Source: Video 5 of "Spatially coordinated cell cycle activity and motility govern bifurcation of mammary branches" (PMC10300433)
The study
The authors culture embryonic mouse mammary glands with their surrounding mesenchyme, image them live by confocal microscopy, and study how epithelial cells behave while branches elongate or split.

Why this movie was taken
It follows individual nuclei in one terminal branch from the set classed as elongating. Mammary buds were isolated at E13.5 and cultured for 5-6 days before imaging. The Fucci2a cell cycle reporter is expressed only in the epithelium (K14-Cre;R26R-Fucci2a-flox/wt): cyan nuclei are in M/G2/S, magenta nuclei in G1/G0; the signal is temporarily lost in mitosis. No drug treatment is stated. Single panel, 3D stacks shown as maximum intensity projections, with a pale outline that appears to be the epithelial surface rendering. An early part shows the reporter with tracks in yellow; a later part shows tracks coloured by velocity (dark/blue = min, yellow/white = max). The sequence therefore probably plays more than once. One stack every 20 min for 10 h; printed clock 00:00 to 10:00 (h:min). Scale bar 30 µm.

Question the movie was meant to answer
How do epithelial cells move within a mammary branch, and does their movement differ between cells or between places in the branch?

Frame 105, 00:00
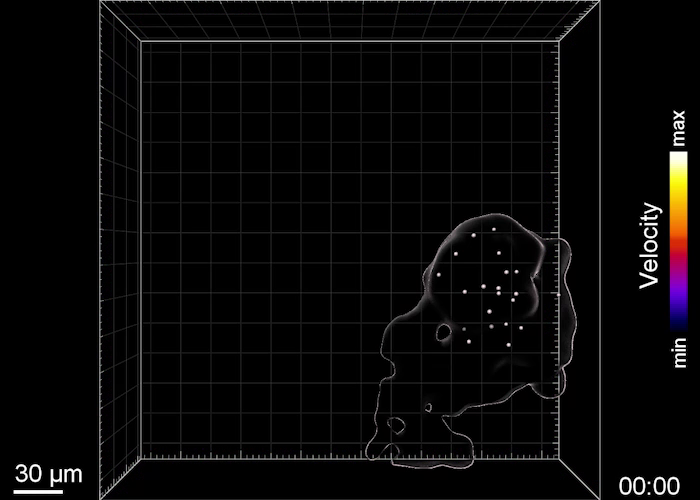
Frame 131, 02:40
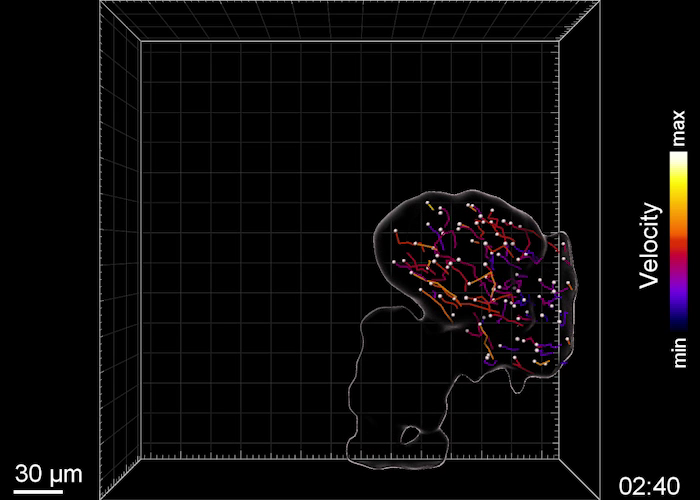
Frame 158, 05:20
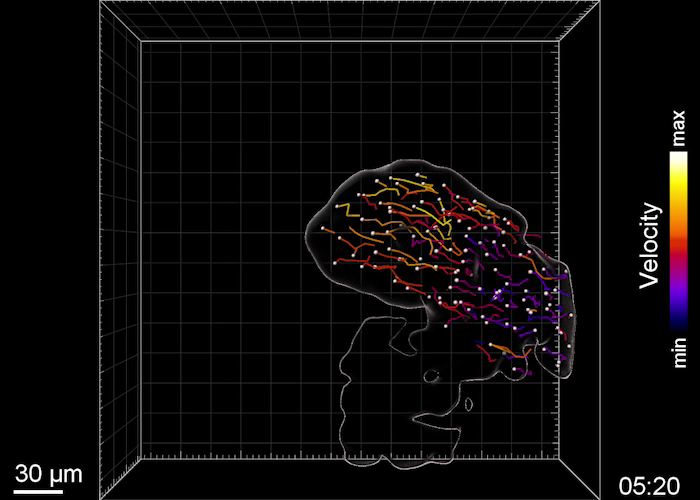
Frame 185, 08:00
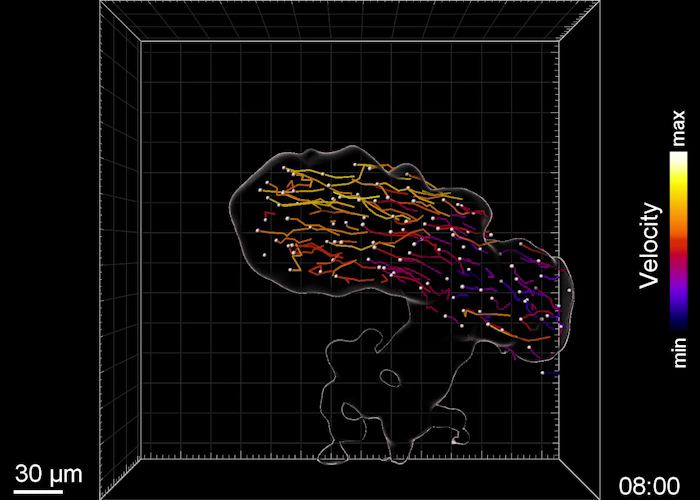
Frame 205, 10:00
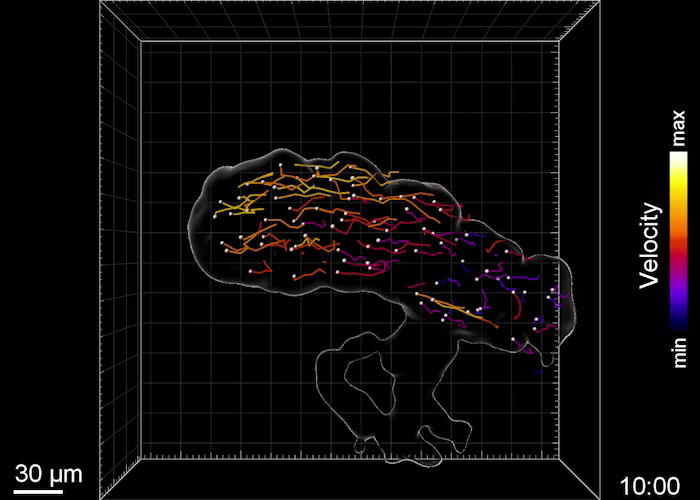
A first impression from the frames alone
A narrow lane of fast, straight-moving cells runs along one side of an otherwise slow stalk. Seen: one or a few high-velocity tracks keep reappearing on the stalk's cleft side while adjacent stalk tracks are slow and kinked. By 10:00 the lane holds a small file whose lead cell gains about 30 µm over its drawn track, more than the tip. Inference: a push from behind should not single out these cells, so this may be a migration route feeding the head, perhaps basal cells using matrix on one flank or cells crossing from the neighbouring lobe. It is not shown that the same cells make up the lane at all times, or that any of them enters the head.

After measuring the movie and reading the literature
A few stalk cells keep pace with tip
In one growing mouse mammary branch, three tracked cells moved in a loose file along one edge of the stalk at roughly the speed of the advancing tip for the last few hours, while 15 of 20 other stalk tracks moved at less than half that speed.

The tests that would decide this finding cannot be run here: the movie is a projection, so depth and cell layer are unknown, and no other elongating branch has published tracks. My automatic tracker also failed its positive control.

The source paper describes elongating branches as fast at the tip and slow in the duct, so that duct cells fall behind. The first reader saw that one edge of the stalk, beside the cleft, does not look slow.

Late in the movie that holds for three tracked cells. In the last two hours about 0.44 of the drawn track in the cleft-side band is fast, against 0.06 or less elsewhere in the stalk. Followed by hand, the three move at 14.9, 20.1 and 14.3 um/h net. The tip advances at 14.9 um/h, and 15 of 20 other stalk tracks move at less than half of that. One lane cell is cyan (M/G2/S), and its nucleus is visible in the fluorescence with the drawn tracks masked. A second, untracked cyan blob seems to follow it, while a cyan neighbour barely moves.

Several measurements go against a special lane. By automatic linking only one of the three exceeds the fastest other track, which may itself be a swap. One has a 12 um step, above the paper's 8 um limit, and after it moves at about 12 um/h, slower than the tip. Straightness hardly differs from neighbours. The fast track on this edge at 3-7 h is another cell that stalls, and until about 7.7 h the opposite edge has fast tracks too. Only one of three outruns the tip. None is shown to enter the head.

A basal identity is not supported: the path lies about 10 um or more inside the projected outline. An origin near the neighbouring lobe is possible for the cyan cell, not shown.

Repeats: none in two movies. The bifurcating movie has scattered, kinked fast tracks; the other elongating movie is not a valid negative.

The paper plots fast duct cells as scatter and finds about 1-3% of tracks going from duct to tip. Fig. 5C, from this movie, seems to show some at the same edge. Neither its text nor the passages read in two other papers describe a lane.

My reading: three fast duct cells that happen to line up, a known kind of cell and a local exception to the backward flow. Cells at another depth are the main rival; a guided route is possible but unsupported. 3D tracks from the paper's nine elongating branches would settle it.

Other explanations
R1, a guided route along the cleft-side flank (matrix, basal cells, or cells from the neighbouring lobe): 12%. For: shared path; the cyan cell sat at the cleft outline near (519,345) at 6.7 h, before it was tracked. Against: L1 stalls; 2 of 3 lane cells are not outliers by the automatic measure; the lane is about 10 um or more inside the projected outline, so basal (6 um or less from the surface in Fig. 5F) is not supported. Needs depth, layer markers and more branches: not available. 
R2, cells at another depth carried with the head or shearing past slow ones: 22%. For: only projections exist. Against: nothing measured excludes it. 
R3, linkage error for the whole lane: 5%. For: L2's 12 um step. Against: L3's nucleus is visible with tracks masked. 
R4, drift, splice or display scaling: about 1%. Frames are held and step regularly; neighbours are nearly still in the same frames.

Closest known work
PMC10300433 (source, opened) is nearest: same tracks, fast duct cells as pooled scatter, rare duct-to-tip passage. Left as new: only that three fast tracks share one edge late in this movie. 
PMC10112963 (opened, passages): mammary organoids; stalk cells average 6.79 um/h, slower than branch cells; cites earlier work in which cells exchange between elongation front and body; no lane in the passages read. 
PMC4760680 (opened, passages): kidney bud; tip cells make long-range moves while sisters lag; different organ and region. 
PMC12746711, PMC10903482, PMC8115695: not opened, search openings only; collective migration in mammary cells or organoids, no such lane mentioned there.

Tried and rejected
Automatic dot linking swaps identities in crowded places, so lane tracks were curated by hand; this helps the lane, and the automatic speeds are lower. Blind pixel tracking of cyan failed, so V1 is not a negative. One persistent lane over 3-10 h was rejected (L1). A strictly one-sided lane was rejected before about 7.7 h. Linkage error for the whole lane was rejected on L3's visible nucleus. Six literature searches gave no report of a stalk lane; this is a limited search.

